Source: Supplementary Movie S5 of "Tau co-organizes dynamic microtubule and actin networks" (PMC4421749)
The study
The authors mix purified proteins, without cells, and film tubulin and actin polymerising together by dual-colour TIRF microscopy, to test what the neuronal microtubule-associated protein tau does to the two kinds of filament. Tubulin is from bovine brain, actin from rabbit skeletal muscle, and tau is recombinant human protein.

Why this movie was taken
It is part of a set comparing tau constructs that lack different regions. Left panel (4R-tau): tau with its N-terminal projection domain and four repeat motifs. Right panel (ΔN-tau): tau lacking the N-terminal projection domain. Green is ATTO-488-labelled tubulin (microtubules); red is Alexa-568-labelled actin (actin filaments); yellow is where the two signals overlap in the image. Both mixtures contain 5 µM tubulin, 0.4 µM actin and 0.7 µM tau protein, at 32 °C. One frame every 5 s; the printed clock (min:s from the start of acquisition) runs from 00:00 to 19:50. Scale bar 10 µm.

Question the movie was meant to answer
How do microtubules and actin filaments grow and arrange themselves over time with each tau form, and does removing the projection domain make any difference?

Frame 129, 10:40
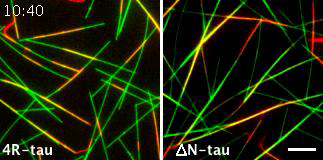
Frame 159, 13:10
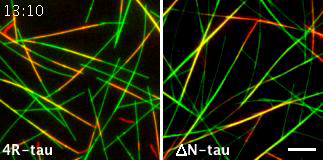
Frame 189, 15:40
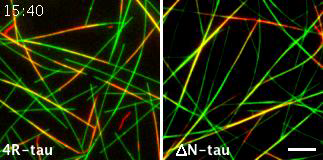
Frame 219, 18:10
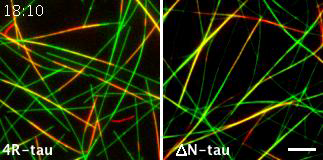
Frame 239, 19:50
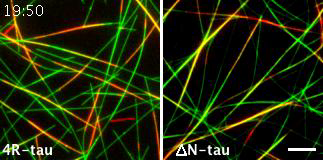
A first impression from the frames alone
One microtubule bridge gains actin, loses it, and gains actin again at nearly the same place. Seen: the strand carries actin on its outer part from about 08:55 and joins the thick composite. At 13:00–13:10 the actin bows away from the line of the strand near the junction. By 13:35 the actin signal is gone and a bare microtubule spans the same gap. The strand looks bare at 18:05, then an actin segment several micrometres long is back near the junction at 18:10 and persists to 19:50. Established: elongation at 0.4 µM actin is too slow for a 5 s reappearance. Inference: ΔN-tau links can peel off, so actin is an exchangeable strut. Actin may first guide or hold the bridge and leave once the microtubule itself spans it; something at this site may favour recapture. The notes describe capture and bridge formation but not this loss and reloading.

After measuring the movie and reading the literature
Actin leaves a microtubule bridge, later returns
In a mix of purified proteins, actin lying along one thin microtubule bridge peeled off within about 25 seconds, and nearly five minutes later actin suddenly reappeared on the bridge near the same junction; where it went in between is not settled.

Tau can hold actin filaments along microtubules, and the source paper shows this as something that builds up. Here one bridge, in one panel, lets go and later regains actin. There is no tau label, raw data or repeat, so the cause is untested.

The strand is a thin microtubule growing from the lower bundle towards a thick actin-rich composite. Actin loads on its tip region at 08:55 and joins the composite within about 30 s. Until 12:50 the red/green ratio is about 1.2-1.9. At 12:55-13:00 the upper part bows sideways. It partly falls back at 13:10, and by 13:20 nothing is left. The green strand stays, though it dims near the top at release, and red remains near bleed-through level for 58 frames. Between 18:05 and 18:10 red at row 60 jumps from -3 to 58 and lasts to the end. About 3 µm appears in one 5 s frame, where growth would add 0.10-0.15 µm. Drift, splicing, bleaching and repeated blocks do not explain it. The reloaded segment is shorter than the first.

Two further things matter. A second microtubule meets the strand near the actin's lower end at about 12:10-12:35, and a brighter green front climbs it afterwards. The later strand is therefore the original plus a partner. Whether the newcomer displaced the actin is open; the peel began at the other end. Also, the lower-left arm at the junction gains red as the strand empties (43 to 78 and 46 to 98 at frames 161-162) and keeps it. That would fit a handover, but the same arm had already shown a block-like rise at frame 154 (27 to 66 and 25 to 52), before any peeling, so I leave it as a candidate.

The strand moves about 0.5 µm on release and about 0.9 µm back around reloading, as a strut would predict. But its largest move, at frames 183-187, came with no actin change, and the return began before actin was visible. A special recapture site cannot be inferred from one event beside an actin-rich junction.

One similar loss was glimpsed in the 4R panel (thumbnails only); the loop was seen in 0 of 3 other movies looked at. The paper reports neither detachment nor reloading. Binding and unbinding is published for anillin and sequential landing for CLASP2. This is a new case of a known kind.

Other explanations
1. Actin only left the TIRF depth and came back. Against: sideways bow in plane while the green strand stays. For: green dims at release, and the paper says single filaments leave the field unless bound or bundled. As an account of the whole loop about 10%; as the source of the reloaded actin (same tethered remainder) about 35%.
2. A different microtubule replaced the original. Against: continuous green track at rows 60-72 across 155-163. Partly true because a second one joined. Full replacement about 5%.
3. Compression or colour artefact. Against: multi-row change lasting many frames, few repeated blocks. About 3% for the loop; about 40% for the arm gain, given the frame 154 step.
4. Growth or depolymerisation in place. Against: about 3 µm in 5 s versus 0.10-0.15 µm expected. About 2%.
5. Bleaching. Against: local, reversed, panel red stable at 22-24. Under 2%.
6. Special recapture site, or guide-then-release. One event, no tau label; an actin-rich composite next to the site makes recapture likely by proximity, and the segment is not identical. Untested.

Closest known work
Nearest: PMC12402178 (anillin; passages opened): on dynamic microtubules some actin filaments 'bound and unbound', mean residence about 2 s (single) and 6.7 s (multiple). Same: reversible F-actin attachment through a passive linker. Different: anillin; seconds, against about 4 min here. Left as new: one tau-linked case with minutes-long residence, peeling and regain, and an unproven handover.
PMC10011731 (CLASP2; passages opened): sequential step-like landing on one microtubule segment and actin bridges. Same: sudden landing. Different: accumulation, no loss-and-regain in passages read, stabilised microtubules.
PMC5719408 (tau/F-actin structure; passages opened): dynamic multivalent binding; no filament exchange in passages read.
PMC4421749 (source; opened): co-alignment and zippering, no unloading.
PMC2784441 (tau proline-rich domain and actin): title and opening only.

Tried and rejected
First loss/gain scan missed this event at both loss and reload, so its low counts were discarded. A relaxed scan recovered the loss (frame 157, x 204, y 67, 14 px) but also gave many crossing, sideways-motion and floating-actin hits; no rate and no 4R versus ΔN comparison is drawn. First arm measurement was on the wrong line, redone in a check. Row 54 tracking jumped to the composite after about frame 138 and was not used. Output of the per-frame front measurement was cut off at frame 154, so the later front times rest on checks. Strut and displacement ideas: evidence mixed, not claimed.

